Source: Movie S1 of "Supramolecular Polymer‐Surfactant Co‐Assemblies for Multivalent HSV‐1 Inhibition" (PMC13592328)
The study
The authors mix a water-soluble supramolecular polymer, made of benzene-1,3,5-tricarboxamide (BTA) monomers, with newly synthesized sulfonated surfactants intended to act against herpes simplex virus (HSV-1). They test how the mixtures assemble, how cells tolerate them and how they act on the virus.

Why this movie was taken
It belongs to the cell-viability tests. Vero E6 cells (monkey kidney line) are filmed with a mixture of BTA and the four-arm surfactant C18-4S at a BTA:surfactant ratio of 5:1 (0.2 equivalents), with the surfactant at 2 mM. A companion movie shows the surfactant alone at the same concentration. No virus is mentioned for this test. The image is a single greyscale panel that appears to be transmitted light, with no fluorescent marker. Imaging ran over 24 h; the file has 96 frames, so about 15 min per frame if evenly spaced (interval not stated, no printed clock). The scale bar is probably 200 µm, as in the matching figure.

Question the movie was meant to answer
How do the shape, membrane integrity and survival of the cells behave over a day in the presence of this mixture?

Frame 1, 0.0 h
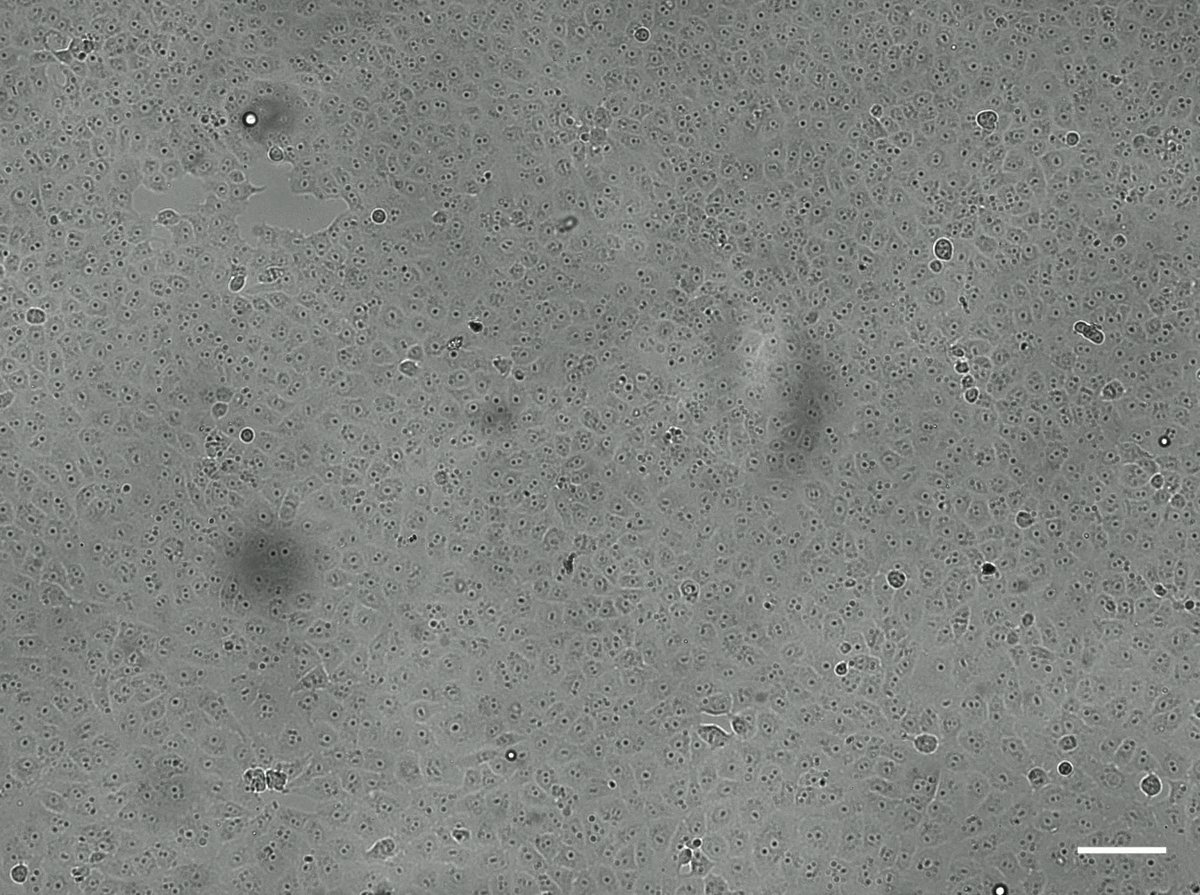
Vero E6 cells are kidney epithelial cells that grow as a flat sheet, anchored to the dish by adhesions and to each other by junctions. Each cell depends on an intact plasma membrane to hold its ion gradients and volume. C18-4S challenges that barrier: its C18 tail can insert into lipid bilayers, while its sulfonated head groups keep it water-soluble and presumably mimic the heparan sulfate that HSV-1 binds. At 2 mM, free surfactant could loosen or dissolve membranes. BTA monomers stack into supramolecular fibres that may take up the surfactant and lower its free concentration, so the film asks whether cells survive a day in the mixture.

The cells start as a nearly confluent sheet, broken by a few small gaps bordered by attached, angular cells. Most are spread and polygonal, their pale nuclei holding one or several dark nucleoli. Scattered rounded, refractile cells may be dividing or detaching, and a few dark, shrunken bodies are probably already dead. I see no widespread blebbing, swelling or detachment. Cell borders are faint, which fits thin, flat cells, but transmitted light without a dye cannot exclude early leakiness, and the delay between adding the mixture and this frame is unknown.

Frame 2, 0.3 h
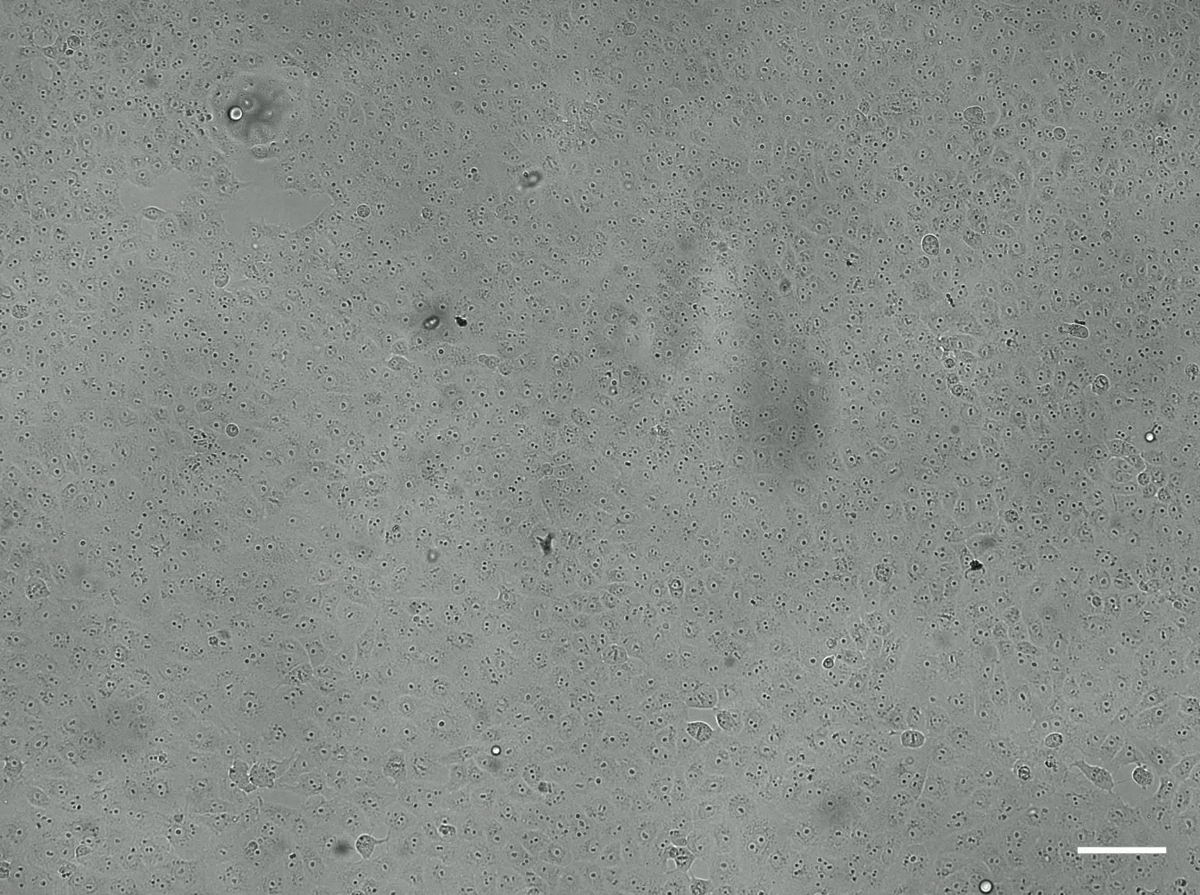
The monolayer stays attached over the first quarter hour, so the mixture has not dissolved or stripped the sheet. The larger gap at the upper left keeps its outline, its bordering cells have not pulled back, and nucleoli remain distinct throughout, so neither broad retraction nor nuclear condensation is visible.

Contrast has changed, though: cell borders and the bright rims of rounded cells fade, while nucleoli look smaller and sharper and the cytoplasm more granular. Many rounded cells are still in place, so they have mostly lost refractility rather than detached. Suspended beads also change their rings, so a focus shift explains at least part of this. A biological contribution is possible: if C18-4S inserted into membranes and let cytosol leak out, cells would lose refractive contrast while nuclei and adhesions stayed in place. An attached sheet is therefore not proof of viability; renewed motility or division would be stronger evidence that the cells are alive.

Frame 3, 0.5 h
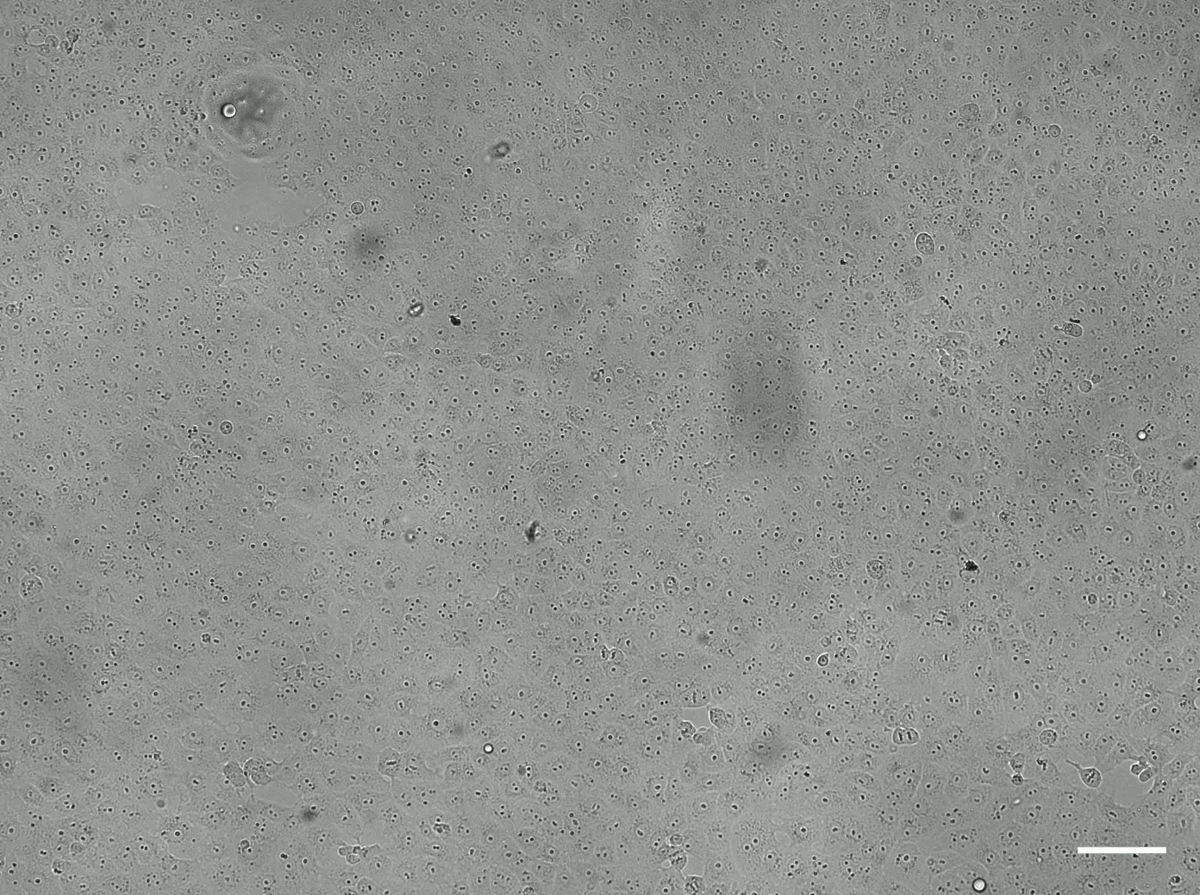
Some cells in the sheet are alive and dividing, since several rounded cells split within about 15 minutes. Beside the small gap at lower centre, a rounded cell with a dark central line, probably its aligned chromosomes, is replaced by two smaller bodies side by side. To its right, another round cell widens and shows two parallel dark bars, as expected when the spindle pulls the chromosomes apart in anaphase. Across the lower-right gap, a third rounded cell becomes two bodies. An actomyosin ring normally then pinches such cells in two. Blebbing could mimic the lobes, but not the paired bars.

That lower-right gap was only a thin crescent around a round cell at 0.0 h, so it probably opened as its bordering cells rounded. On its near side, an elongated cell pulls into a rounder body that keeps a thin tail, consistent with cortical contraction while one adhesion holds; this could be mitotic rounding or early retraction.

Such activity needs ATP and controlled ions, which weakens the earlier suggestion of widespread leakage, at least for these cells. The remaining sheet stays attached, with nucleoli still distinct. The upper-left gap looks fainter, but low contrast there prevents calling it closure.

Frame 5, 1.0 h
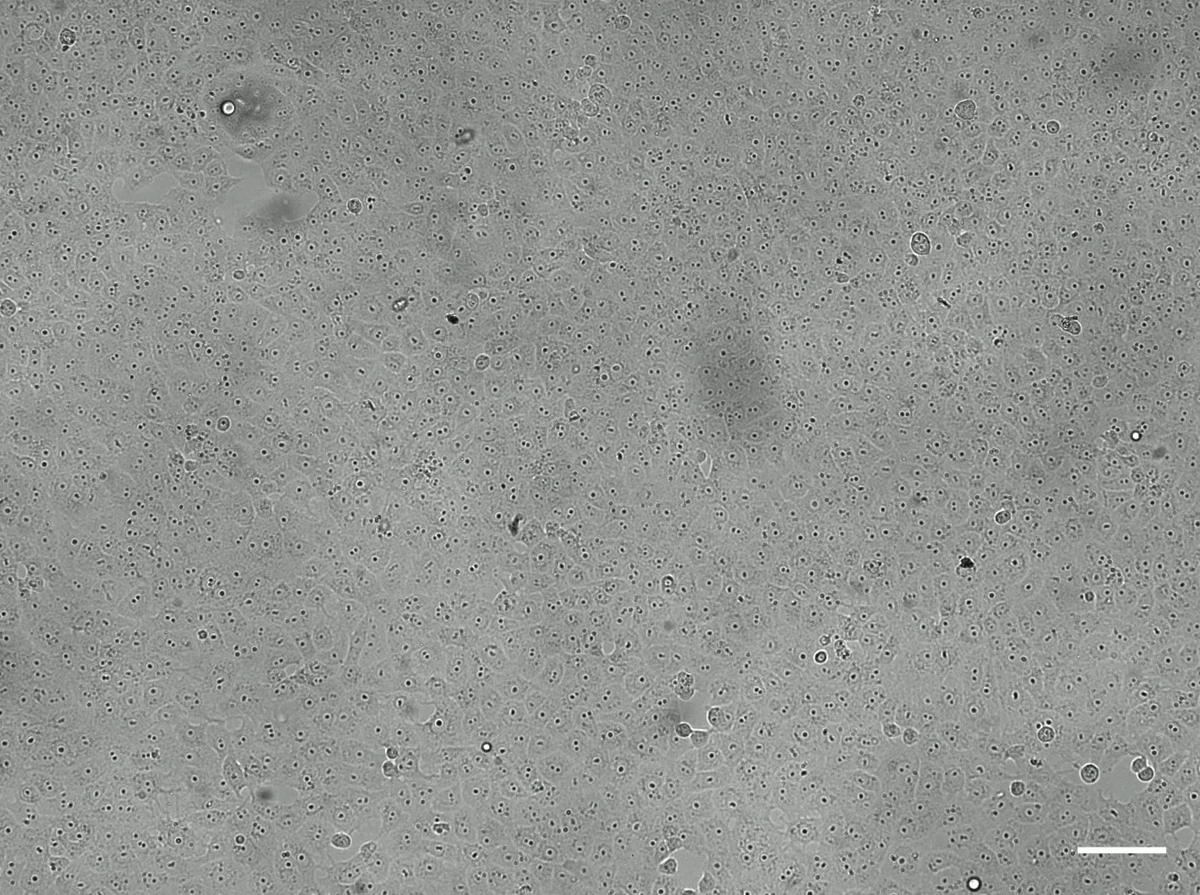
The sheet remains attached and active, and its dividing cells keep progressing. Right of the small lower-central gap, the cell with separated chromosomes resolves into two round bodies that stay side by side, as expected of daughters after cytokinesis. The pair across the lower-right gap also stays together; irregular blebbing would be less likely to leave such stable pairs.

Beside the same gap, the tailed cell still holds a thin tail at 0.8 h and has drawn in nearly all of it by 1.0 h, becoming a smooth sphere in place. Its actomyosin cortex probably pulled in the last attached process. Mitotic rounding remains possible, but so does early detachment; division or respreading would decide. More bright round cells now stand out elsewhere, though sharper contrast accounts for some of them.

Cell borders and the upper-left gap are visible again, so the earlier fading was mainly focus, and the suggestion of leakage loses most of its support. That gap had not closed. Across the sheet, nucleoli remain distinct and neighbours stay in contact, so one hour in the mixture has caused no widespread lysis or retraction, though subtle membrane leakage would not show here.

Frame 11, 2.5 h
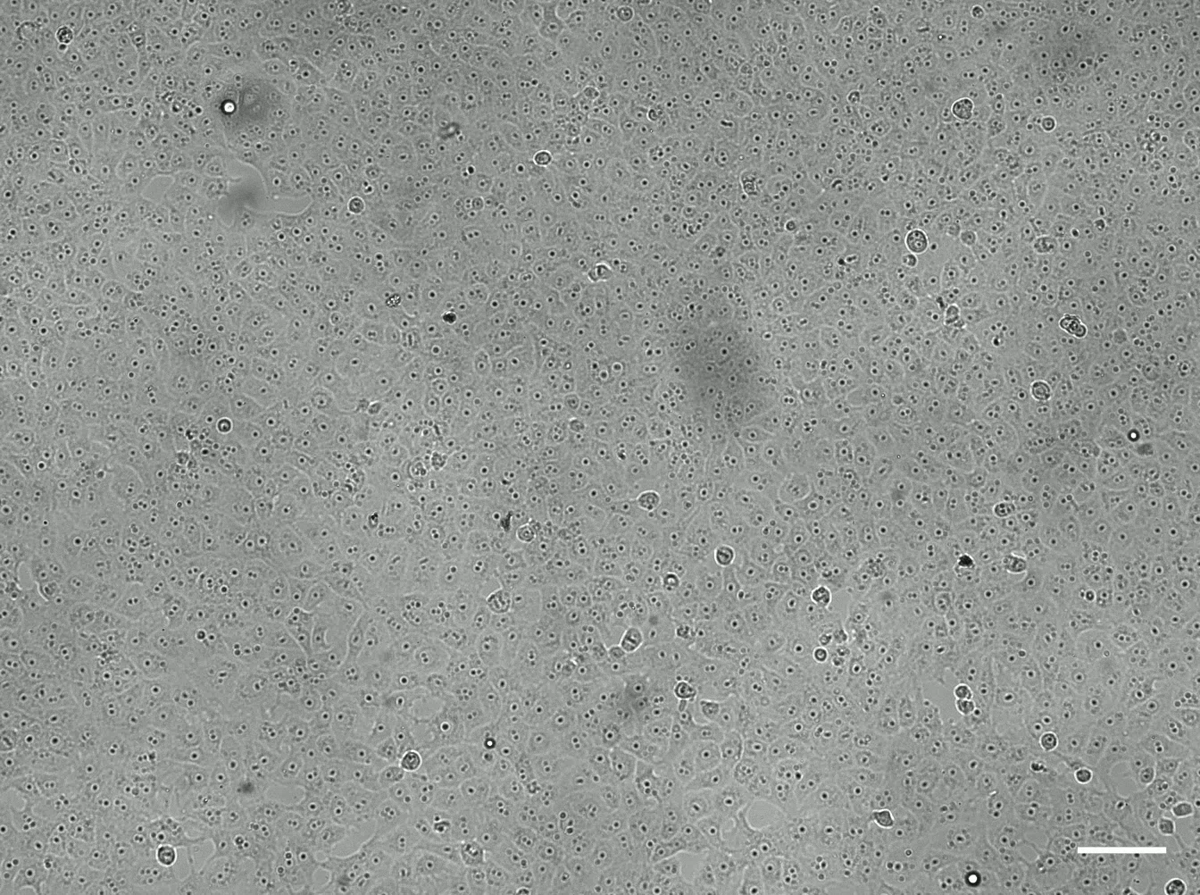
The sheet is now clearly proliferating: one cell to the right of lower centre goes through mitosis from start to finish. It pulls in its corners by 1.5 h, becomes a sphere with a dark central bar by 1.8 h, keeps that bar through 2.3 h, and is two rounded bodies by 2.5 h. The bar is most likely chromosomes held at the metaphase plate until the spindle checkpoint is satisfied; anaphase and cytokinesis then finish within about 15 minutes. In the lower-right corner, another cell holds a bar from 1.3 to 2.0 h and is two bodies by 2.3 h. Other cells round up around 2 h, some with a similar bar. Completing division requires working microtubules, actomyosin and ATP, strong evidence against acute toxicity in these cells.

The tail-withdrawing cell beside the lower-right gap becomes two-lobed at 1.3–1.5 h, and by 2.5 h it is one round body beside a flatter partner. That favours mitotic rounding, though a large bleb is possible. The clear spaces beside rounding cells probably come from mitotic retraction rather than loss of neighbours. Meanwhile the upper-left gap narrows and the small lower-central gap nearly disappears, as bordering cells spread or crawl inward.

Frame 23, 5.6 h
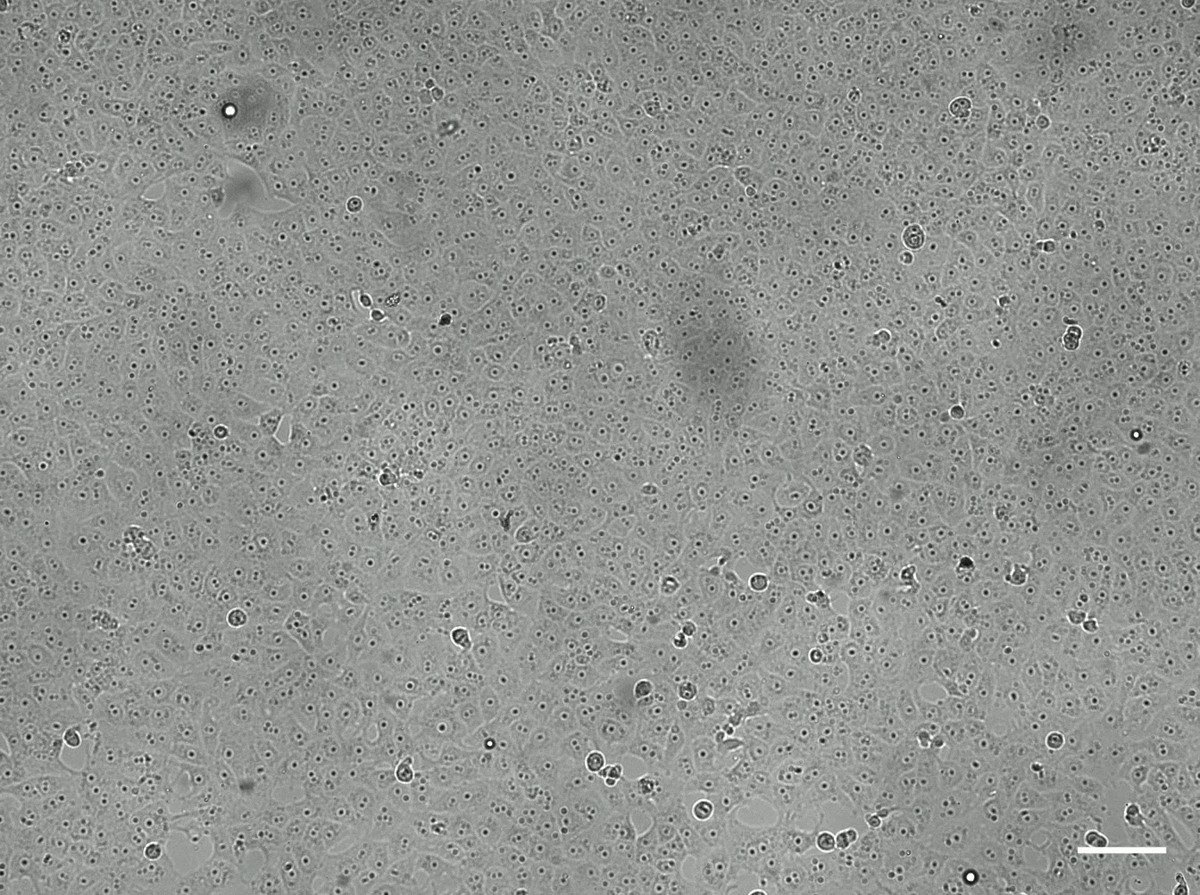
Some dividing cells now finish the cycle and rejoin the sheet, while others stall or break up. The daughters born at 2.5 h to the right of lower centre no longer stand out as spheres by about 4.5 h, and the last round body of the tailed cell flattens by about 3.5 h. Respreading requires rebuilt integrin adhesions and cortical actin, so it shows more about cell health than division alone.

Nearer the centre, a cell is round with a chromosome bar by 2.0 h, elongates only at 4.3 h, is two bodies at 4.5 h and three or four by 4.8 h, then becomes low and uneven by 5.6 h. More than two hours before splitting is slow for a typical mitosis, and the extra bodies suggest blebbing or a multipolar division. A checkpoint delay from the mixture, illumination or culture stress is possible. Its neighbour rounds by 4.5 h, shows a bar at 4.8 h and is still undivided. Farther down, another cell rounds by 4.0 h, also shows a bar and has not divided, beside an older sphere that stays round.

A nearby cell becomes lobed around 4 h and ends as irregular small bodies, while a granular cluster appears at the left; both suggest apoptosis. The rest of the sheet holds together, and the upper-left gap narrows further.

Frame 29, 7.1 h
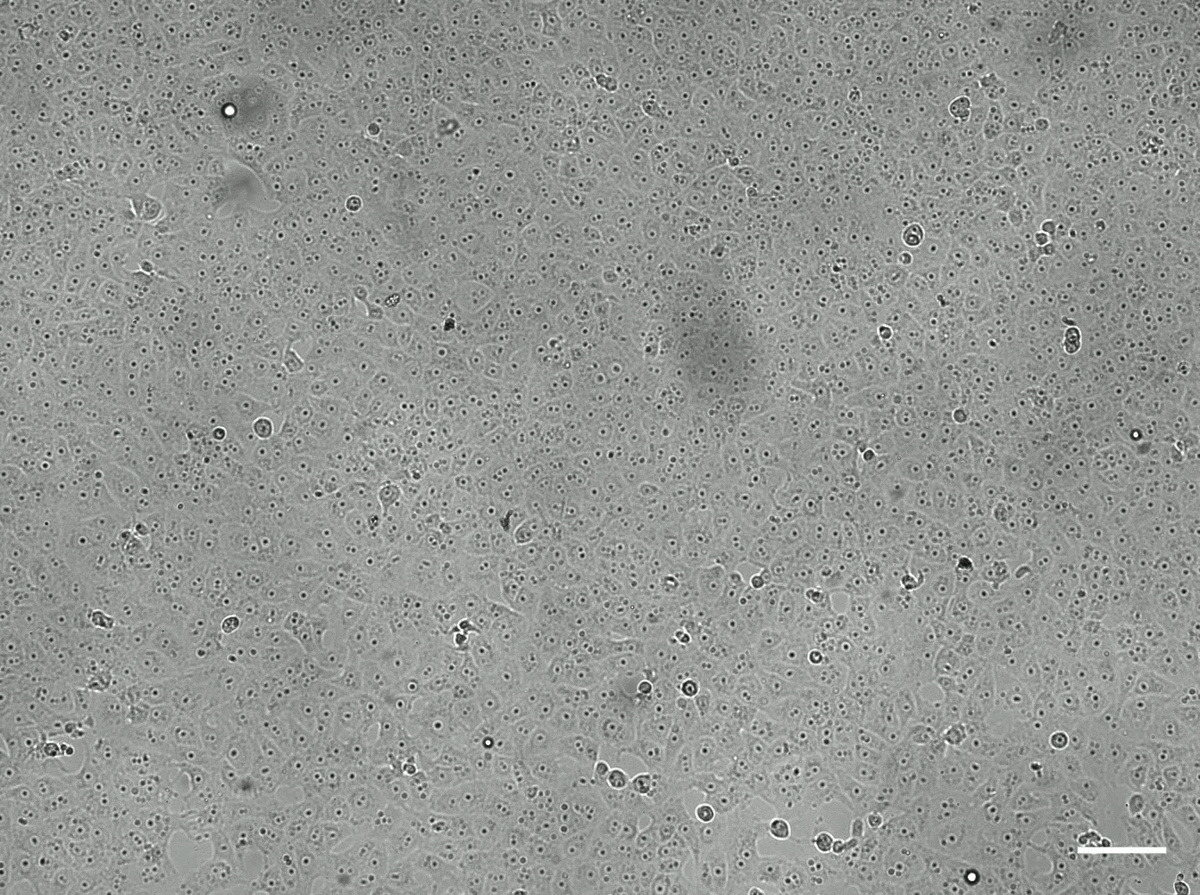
The sheet is still turning over, with new mitotic rounding alongside a few deaths. A cell bordering the narrow left-hand gap rounds by about 6.3 h, shows a dark bar at 6.3–6.8 h that is probably its aligned chromosomes, and is a full sphere by 7.1 h, while the gap shrinks to a thin crescent. Near the lower gaps, more round and paired bodies appear; some are probably daughters, but several rounded cells lie where the largest gap has opened slightly, so retraction is also possible.

Below centre, the cell that rounded by 4.0 h and held a bar shrinks and becomes irregular from about 6.3 h. It never visibly divided, so death after a mitotic delay, probably by apoptosis, is the better reading; the older sphere beside it stays round. To their left, a cell that stayed round until 6.6 h becomes two-part, then an irregular cluster: blebbing or a disordered division.

Left of centre, another cell rounds by 6.1 h, then loses contrast and shows a process by 7.1 h, without visible division. It may be reattaching, perhaps after failed mitosis, or swelling as its membrane fails. Elsewhere, attached neighbours and distinct nucleoli still argue against general membrane lysis.

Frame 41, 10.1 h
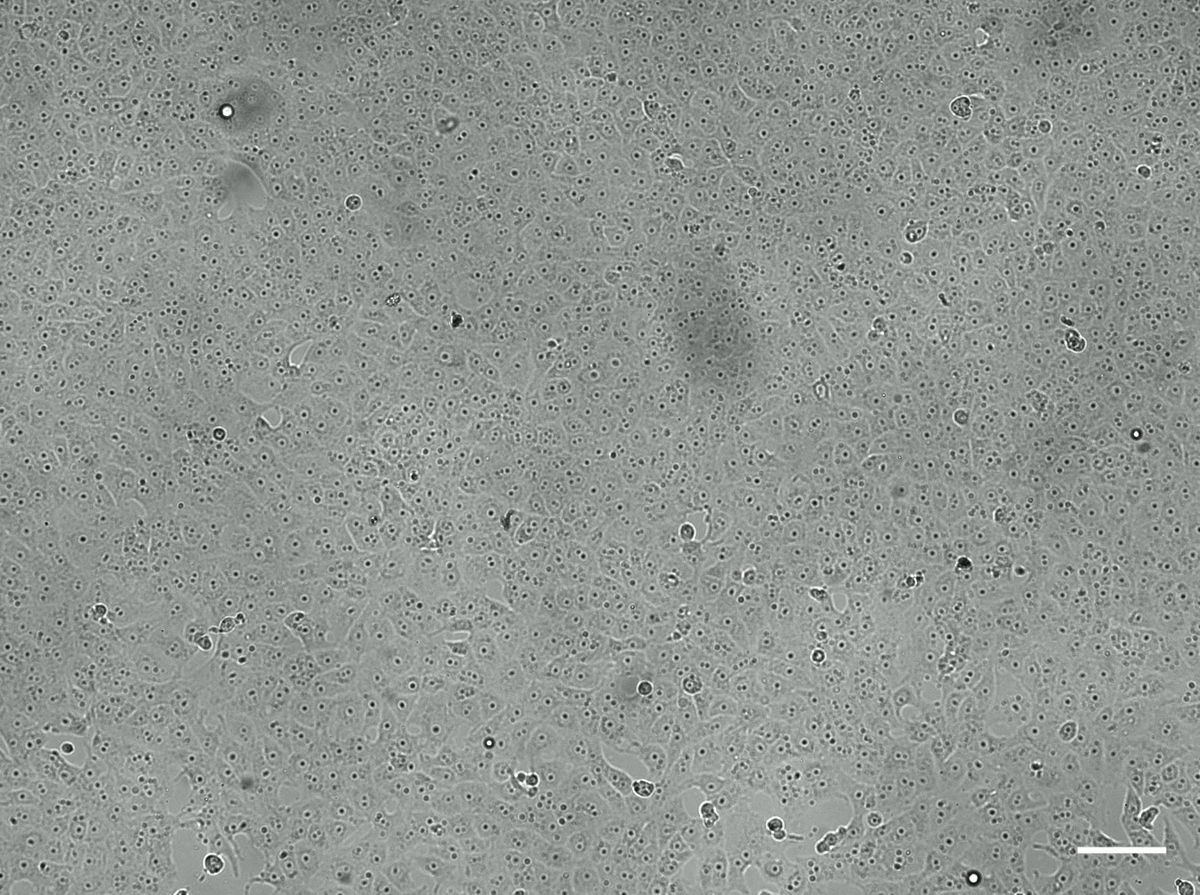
The sheet still holds together, but its cells turn over unevenly: some divide and recover while the lower edges loosen. Just below centre, a cell withdraws its corners at 7.6 h, is a sphere by 7.8–8.1 h and becomes oval. By 9.3 h a round body of clearly smaller size sits beside a low, granular body that was not there before, and the pair persists to 10.1 h. This fits a division about 1.5 h after rounding, with one daughter spreading first, although no clear furrow was caught.

Left of centre, the sphere with the chromosome bar stays undivided until 8.1 h, breaks into about four lobes by 8.6 h, then draws back into a small body that is flattening by 10.1 h. Multipolar division or blebbing could do this. Just above it, another cell rounds, constricts at 8.6 h and becomes two bodies by 8.8 h, a more orderly cytokinesis; these flatten by 10.1 h beside a crescent-shaped space.

Along the lower margin, the central gap widens, the lower-left gap enlarges by about three quarters, and angular cells at the lower-right corner pull apart from about 8.6 h. Weaker adhesion, contractile tension or local cell loss could do this. Distinct nucleoli elsewhere argue against general lysis; without an untreated control, the mixture cannot be blamed.

